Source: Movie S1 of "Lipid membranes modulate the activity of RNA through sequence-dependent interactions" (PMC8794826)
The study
The authors mix RNA with artificial lipid membranes in different physical states (solid-like gel or fluid) and test whether RNA binds them and whether this affects the activity of a ribozyme. No cells are involved.

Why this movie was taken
It follows a giant unilamellar vesicle, made from DOPC and DPPC lipids (1:1), while the chamber is warmed at about 3.4 °C per min. At the starting temperature this mixture forms separate gel and liquid domains. The membrane carries 0.5 mol% DiD, a lipid dye that favours liquid domains and is excluded from gel domains. Random-sequence 40-nucleotide RNA is stained with SybrGold. The colours are not defined in the text; magenta is most likely DiD and green SybrGold-stained RNA. Calcium and magnesium (5 mM each) were added before imaging. Single panel, camera images, 63x water objective; the methods give one measurement every 5 s. The printed label is temperature (20 °C in the first frame, 36 °C in the last), not time. Scale bar 5 µm.

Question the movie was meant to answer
Does the distribution of RNA and of the lipid dye on the vesicle depend on temperature, and if so, how?

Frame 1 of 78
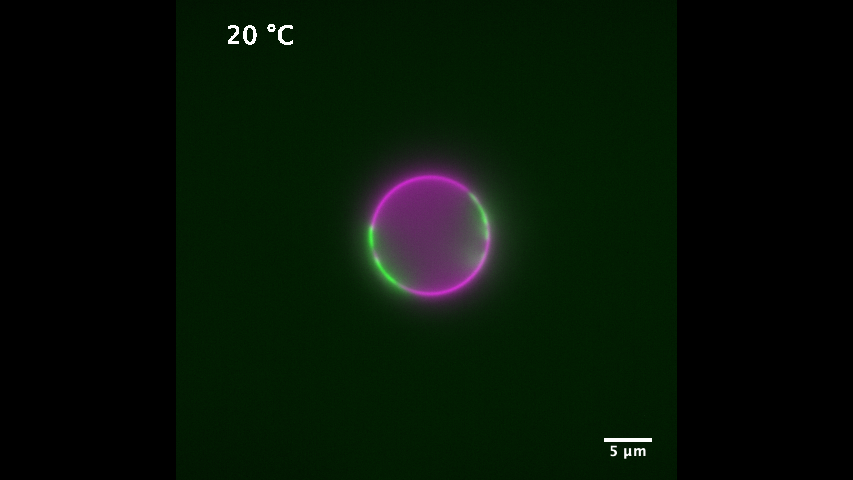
The vesicle is a single closed bilayer about 12 µm across, built from two phosphatidylcholines that pack differently. DPPC's straight saturated chains freeze into a gel (pure DPPC melts near 41 °C), while DOPC's kinked unsaturated chains stay fluid far below 0 °C. At 20 °C the mixture therefore separates into DPPC-rich gel domains and a DOPC-rich liquid phase. No protein or cationic lipid is present to recruit RNA. Both the RNA backbone and the zwitterionic headgroups carry phosphates, so calcium and magnesium probably bridge them. In other work, magnesium bridges DNA to gel-phase DPPC vesicles but not to fluid phosphatidylcholine (PMC8154537). Warming tests whether RNA binding depends on that gel order.

Now the membrane is phase-separated and RNA is concentrated on the gel. Taking the signals as most likely assigned, SybrGold marks two neighbouring arcs on one flank and another on the opposite flank, where DiD is depleted, to about a third of its liquid level along the paired arcs. Beside the opposite arc lies a blurred RNA patch over DiD-bearing rim, probably gel tilted out of the focal plane. DiD fills the intervening liquid membrane, which carries only a faint SybrGold line, about 5% of the gel signal. The surrounding solution is dim, so RNA is concentrated at the membrane, although unbound RNA cannot be ruled out. The glow across the interior is probably out-of-focus membrane rather than lumenal contents. The smooth round outline shows the bilayer is intact despite its solid patches.

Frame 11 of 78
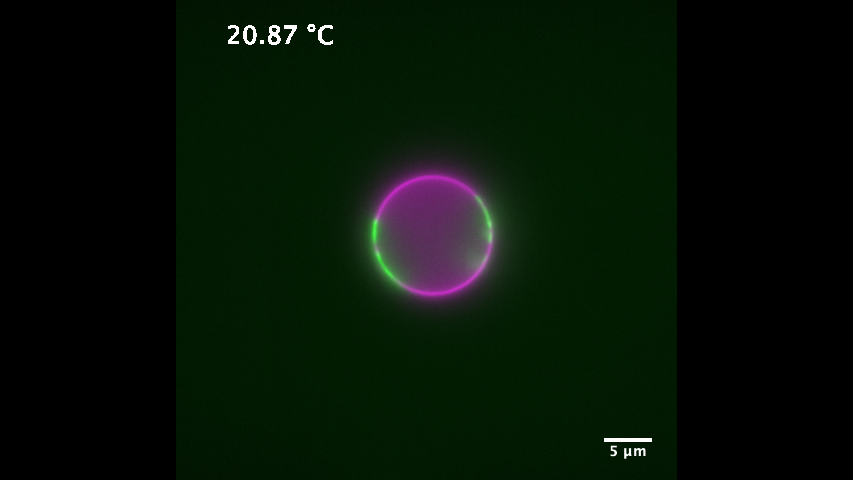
The membrane stays phase-separated and RNA stays on the gel, so this stretch serves mainly as a baseline. The label holds at 20 °C for most of it and has reached only 20.87 °C, still far too cool to melt most of the DPPC-rich phase. The SybrGold arcs keep about the same extent and brightness, and DiD still fills the liquid membrane between them. Exposure to light over these frames therefore causes no obvious loss of RNA signal, which will help in judging later changes.

The domains on both flanks shift slightly around the rim, and the narrow DiD-bearing gap between the two neighbouring RNA arcs persists. This is probably the whole vesicle turning a few degrees, or patches drifting in the fluid phase, rather than melting. The neighbouring gel patches do not fuse or round up together, as expected for solids, whose lipids diffuse too slowly to merge like liquid droplets.

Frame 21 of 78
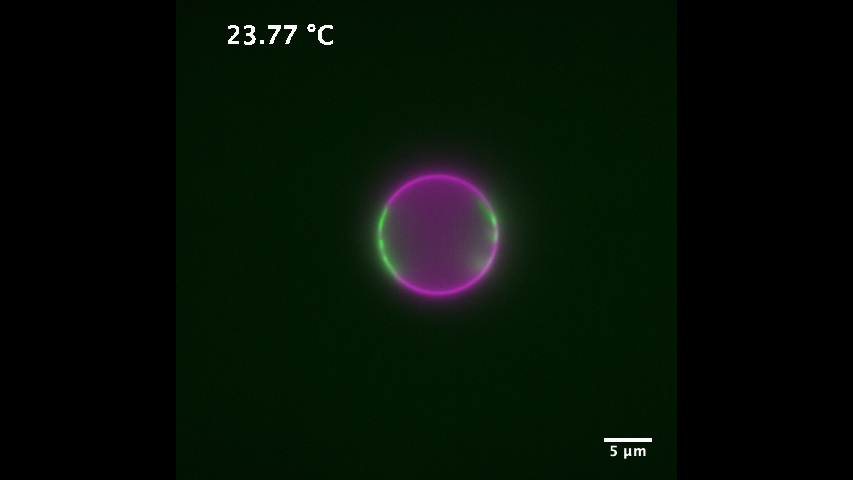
The gel domains survive this 3 °C of warming, and RNA stays bound to them. The pair of SybrGold arcs on one flank still spans about the same length of rim. DiD remains depleted there but slightly less strongly, at about 0.40 of its level in the liquid membrane compared with about a third before. This could be early softening of the gel or an optical effect of plates tilting, because most of the change comes as the arcs shift at about 21.5 °C. In other work, equimolar DOPC/DPPC bilayers keep gel and liquid together at 22 °C, with phase limits that vary with preparation and method (PMC10146409). Some DPPC is probably already dissolving into the liquid phase, but without a resolvable loss of RNA-bearing membrane.

The paired patches slide together about 10–15° around the rim, while the opposite patch barely advances and its upper part tips off the equator. That argues against simple turning in the image plane, favouring drift through the fluid membrane or rotation about an oblique axis. The SybrGold arcs dim by roughly 15%, but the surrounding solution dims about as much and DiD by somewhat less. Weaker fluorescence on warming or bleaching therefore explains it better than RNA release. The liquid membrane gains no clear RNA signal.

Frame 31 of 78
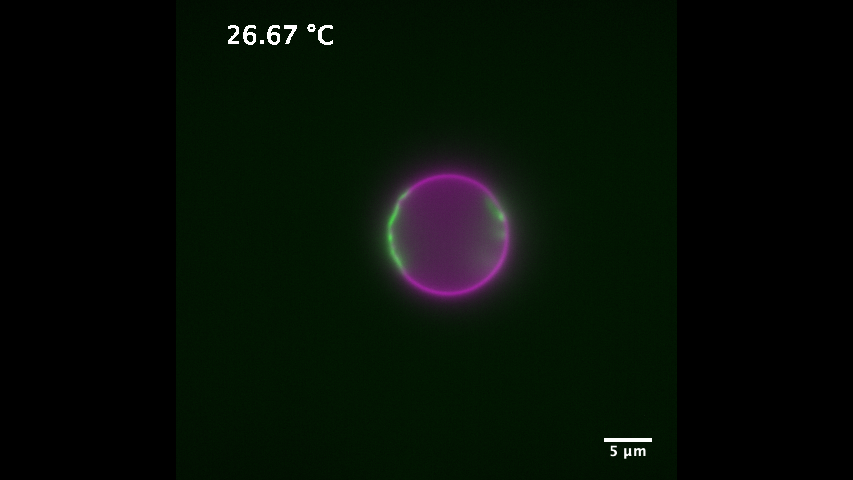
The gel domains still hold their RNA at 26.67 °C, but the membrane carrying them has lost its smooth curve. The SybrGold-bearing flank now runs in nearly straight segments with shallow bends between them, departing from a circle by up to about 0.2–0.3 µm, while the DiD-rich liquid membrane stays round. This fits stiff gel plates hinged at softer seams. The facets become clear from about 25 °C, probably because warming expands membrane area faster than the enclosed water volume. DPPC that melts would add to this, since fluid lipids occupy more area, and the lower tension would let the plates flatten. A newly exposed, stiffer part of the domain rotating into focus could also contribute.

RNA-bearing membrane on this flank has not shrunk: its leading end advances about 20° around the rim and its trailing end about 10°. A thin extra segment comes into view in a single 5 s step at 24.64 °C, too abruptly for growth, so it probably tilted into focus. DiD along the RNA-bearing flank has meanwhile risen from about 0.40 to 0.53 of its liquid level. Some liquid lipid may be opening between the plates before RNA coverage falls, although tilt would also blur the contrast. The opposite patch stays tilted and flickers with focus. RNA brightness shows no steady decline, so the earlier dimming probably was not release.

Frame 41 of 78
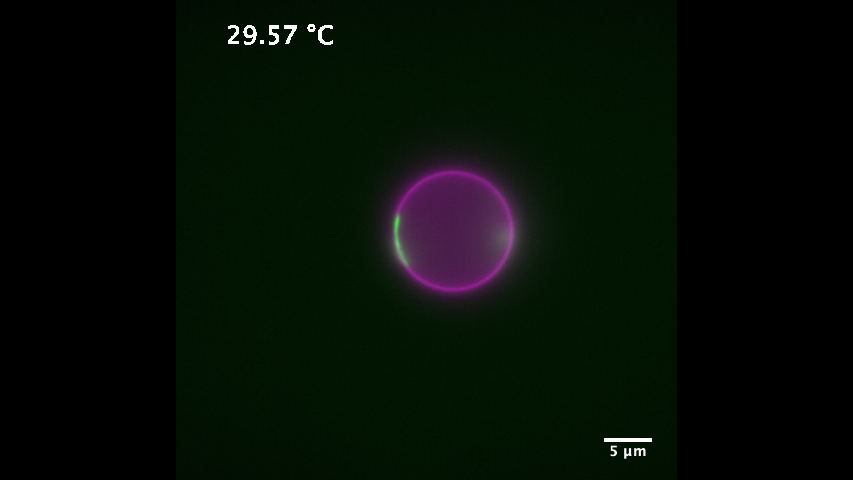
The gel domains now appear to be losing ground in the focal plane, and RNA disappears from the membrane along with them. Up to 28.70 °C the larger SybrGold-bearing flank keeps about nine-tenths of its extent. At 28.99 °C its thin end segment vanishes within one 5 s step, and by 29.28 °C the arc is shorter by about a third. The sharp patch on the opposite flank drops out at 29.28 °C, leaving a blurred patch beside it. DiD now lines the vacated rim, as expected where DPPC melts into the liquid phase and the dye can enter. Tilt out of focus explains this loss as well as melting does, because the end segment had entered view just as suddenly at 24.64 °C.

Better evidence for softening gel is the remaining arc, where DiD reaches roughly two-thirds of its liquid level. Its RNA stays as bright as before, so coverage per length of surviving arc is not thinning evenly. RNA and partly recovered DiD now share the same stretch, probably because gel plates and fluid seams lie too close together to resolve. Vacated rim shows no gain in RNA above the faint liquid-phase level, so any RNA lost has not visibly spread through the bilayer. It may have detached into solution, where it would be too dilute to see. The facets have also smoothed out, consistent with fewer stiff plates in the still-closed vesicle.

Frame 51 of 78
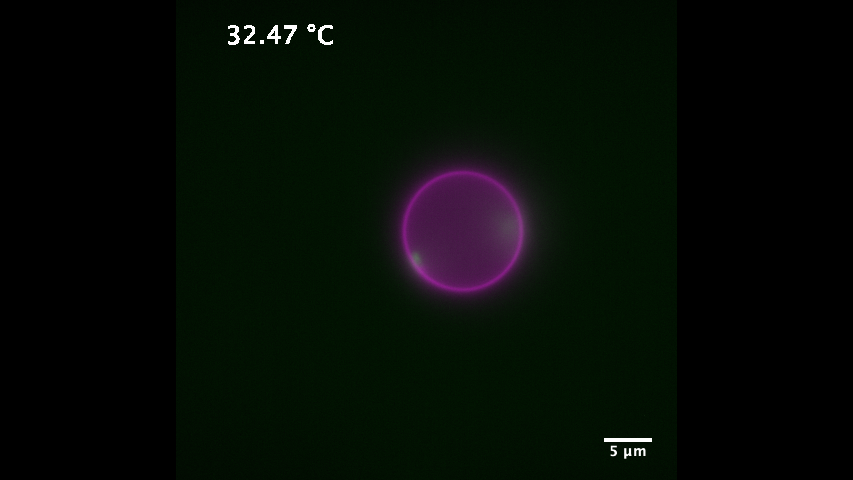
The last extended gel domain dissolves into the liquid phase, and nearly all the equatorial RNA goes with it. From 29.57 to 31.02 °C the main SybrGold arc keeps its length of about 60° and stays beaded, probably as gel plates separated by softer seams. It then collapses, halving by 31.60 °C within about 10 s and almost vanishing by 32.18 °C. The DiD-poor gap fills in step, from about two-thirds of the liquid level at 30.73 °C to nearly five-sixths at 31.31 °C, and DiD then runs continuously around the rim. This paired change is the clearest sign in the movie so far that RNA leaves as gel melts.

Some losses are still tilt. A faint RNA-bearing segment briefly reappears on the rim vacated earlier, at 30.15–30.44 °C, so part of that domain had persisted out of focus. The opposite patch sharpens at about the same time, then fades to a haze. At 32.47 °C a spot of RNA returns slightly inside the rim, showing that a remnant on the main flank also survives out of plane.

Fluid membrane gains no clear RNA signal, which favours release over spreading. The solution does not brighten, so release is inferred; dilution and weaker SybrGold fluorescence when warm could hide freed RNA.

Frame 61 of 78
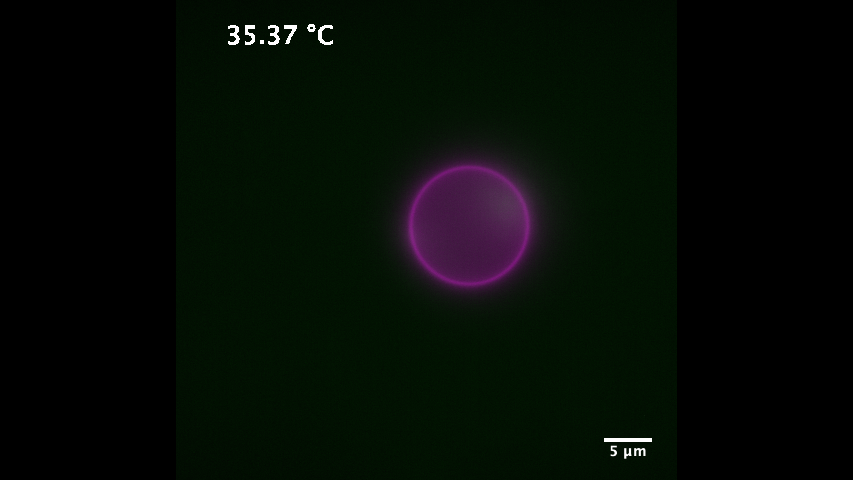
The vesicle's equator is now almost entirely fluid and nearly free of RNA, but a compact remnant holds RNA well above the temperature where most of the gel had gone. It comes back into focus from 32.76 °C, is a short, bright SybrGold segment at 33.05–33.92 °C, and shifts back and forth along the rim. Its signal fades from 34.21 °C, with a blurred trace still visible at 35.08 °C and almost gone by 35.37 °C.

The remnant is also rich in DiD, at more than twice the level of the surrounding rim, which a simple dye-excluding gel plate would not show. RNA and DiD look displaced from each other in some frames, but the displacement follows the remnant's movement as if the two signals were recorded a few seconds apart. They probably sit on the same structure. It may be a small fold or lipid clump held together by RNA and divalent ions, with extra membrane layers carrying DiD.

Its disappearance could be melting or renewed drift off the equator. Much weaker RNA specks cross the rim elsewhere, for example at 33.63 and 33.92 °C, so other small remnants probably drift through the focal plane. A mobile SybrGold haze also persists on the opposite flank at 35.37 °C. The rest of the rim keeps only the faint SybrGold line seen on liquid membrane from the start.

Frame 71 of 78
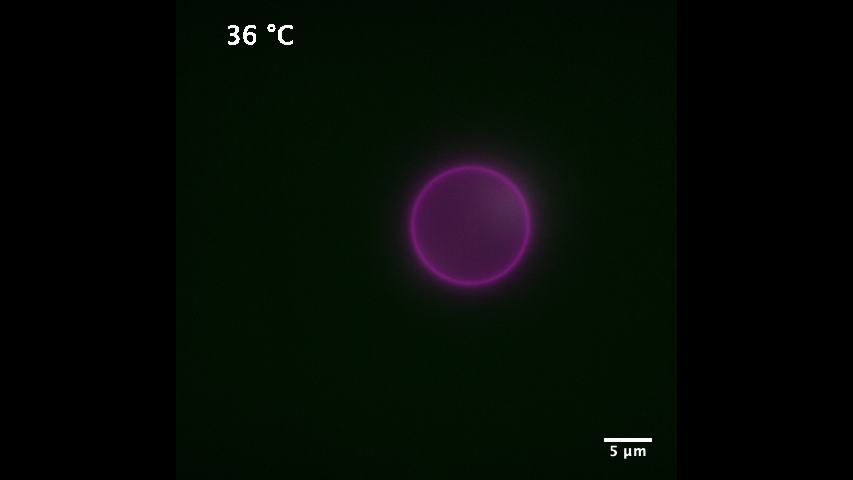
The vesicle has settled into a mixed, fluid state, and its equator does not regain RNA-bearing domains. Warming ends at 36 °C, and over the roughly 35 s held there, DiD lines the rim without gaps, as expected once DPPC and DOPC share a single liquid phase. The bilayer stays round, closed and about 12 µm across, so RNA was not lost through rupture of the vesicle. A faint SybrGold line still follows the rim, at about half its starting strength, having dimmed roughly in step with the solution. It could be weakly bound RNA or the stain itself in the membrane. Fluid membrane therefore holds at most a few per cent of the signal that gel carried, and that level does not rise at steady temperature.

The faint SybrGold haze persists on one flank, shifting between frames and looking somewhat weaker than at 35.37 °C, though partly within its flicker. It is probably RNA on an out-of-focus remnant. Its survival during the hold fits a clump bridged by divalent ions better than ordinary gel, which should melt quickly here, but a single focal plane cannot settle this. This movie does not test reversibility. In the study's companion cooling movie, RNA returns on DiD-poor patches from about 28 °C.

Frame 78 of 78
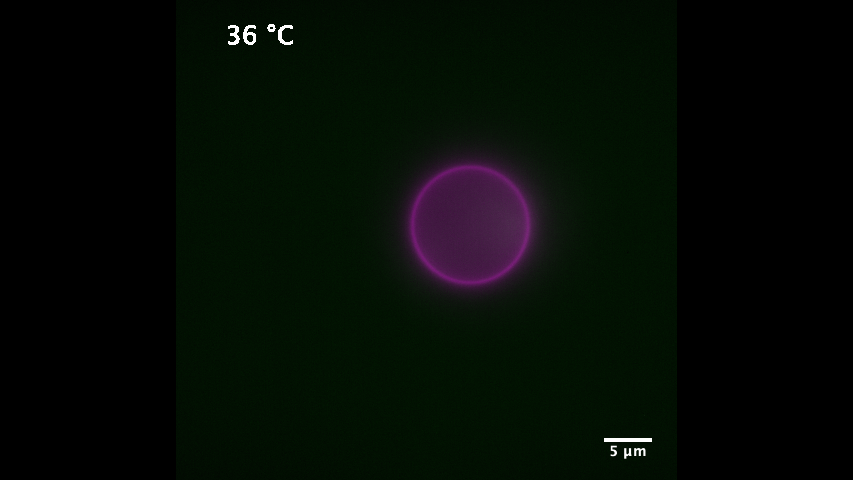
The membrane stays in its mixed, fluid state through roughly another 35 s at 36 °C: DiD lines the round rim without gaps, and no RNA-bearing domain returns to the equator. A very weak speck touches the rim once, soon after the start of this stretch, probably a small remnant drifting through focus. RNA binding therefore does not recover at steady temperature.

The faint SybrGold haze is still there, wandering a few micrometres along one flank within seconds, with no fading beyond its flicker. That mobility fits a small RNA-bearing remnant carried in a fluid bilayer, although rotation of the whole vesicle would look similar. Loss of RNA is thus nearly complete in the focal plane, but not proven for the whole vesicle.

Overall, RNA tracked the gel: it was concentrated on DiD-poor domains when cool, disappeared mostly between about 29 and 32 °C as they melted, and never visibly spread into the liquid phase. Gel order, rather than temperature alone, probably controls binding, but a warming ramp changes both together. Cooling can show reversibility but cannot separate the two; a purely fluid vesicle at 20 °C would. In other work, DNA bound gel DPPC but not fluid POPC at room temperature, with magnesium present (PMC8154537), which favours gel order.

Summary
The vesicle is a lipid bilayer whose ability to hold RNA appears to depend on how its lipids pack. At 20 °C, DPPC-rich gel domains coexist with a DOPC-rich liquid phase. SybrGold-stained RNA lies on the DiD-poor gel, probably through calcium and magnesium bridges; liquid membrane carries only about 5% as much signal. Assuming 5 s per frame, warming begins about 35–40 s in. RNA stays on the gel up to 28.7 °C, while the domains drift or turn, become faceted from about 25 °C, and exclude DiD less strongly. Between 28.7 and 29.3 °C (about 185–195 s), the main RNA arc shortens by a third, at least partly by tilt. The remaining 60° arc holds until 31.02 °C, halves by 31.60 °C (about 235 s) and almost vanishes by 32.18 °C, while DiD fills its gap, as expected for melting gel. One remnant rich in both RNA and DiD returns to focus at 32.8–33.9 °C and fades to a trace by 35.1 °C (about 295 s). At 36 °C (about 315–385 s) the membrane looks uniformly fluid and intact. RNA-bearing domains do not return at the equator, but a faint haze persists.

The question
Yes, both distributions depend on temperature. Frames 1–31 show RNA on DiD-poor domains and DiD in the liquid membrane. Frames 38–50 show RNA disappearing, mostly between about 29 and 32 °C, as DiD spreads around the rim. Frames 61–78 show a continuous DiD rim with only a faint SybrGold line in focus. The movie answers this clearly for the equator of one vesicle, taking the channels as most likely assigned. The companion cooling movie shows the reverse: RNA returns on DiD-poor patches from about 28 °C and its coverage grows toward 20 °C. This movie only partly answers why: gel melting fits best, but temperature and lipid order change together in both ramps. In other work, nucleic acid bound gel but not fluid phosphatidylcholine at the same temperature (PMC8154537). Release into solution is inferred, because both signals and the background dim overall, and loss over the whole vesicle is unproven without other focal planes.

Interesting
First, RNA persists on a compact, DiD-rich remnant at 33–34 °C. It could be a fold or lipid clump bridged by RNA and divalent ions. The companion cooling movie opens at 36 °C with a similar structure rich in both signals, which argues against ordinary gel. Confidence is moderate, since focus changes. Z-stacks, adding EDTA while warm, and RNA-free vesicles would test this.

Second, the gel flank becomes faceted near 25 °C, then smooths. Stiff plates may flatten as membrane tension falls. Yet the diameter stays near 12 µm although melting should add area, so excess membrane may be stored in undulations or folds. Faceting is fairly certain; its cause is a guess. Micropipette tension control and three-dimensional imaging would help.

Third, the surviving RNA arc stays bright while DiD within it rises from about a third to two-thirds of the liquid level, before the arc collapses. RNA may stay on gel plates as fluid seams open between them, suggesting that binding follows local gel order. Confidence is moderate, because tilt mimics some loss and some DiD recovery. Directly labelled RNA, an order-sensitive membrane dye, and varied DPPC fractions could show whether the release temperature follows the melting temperature, and RNA-free controls whether RNA stabilises gel.

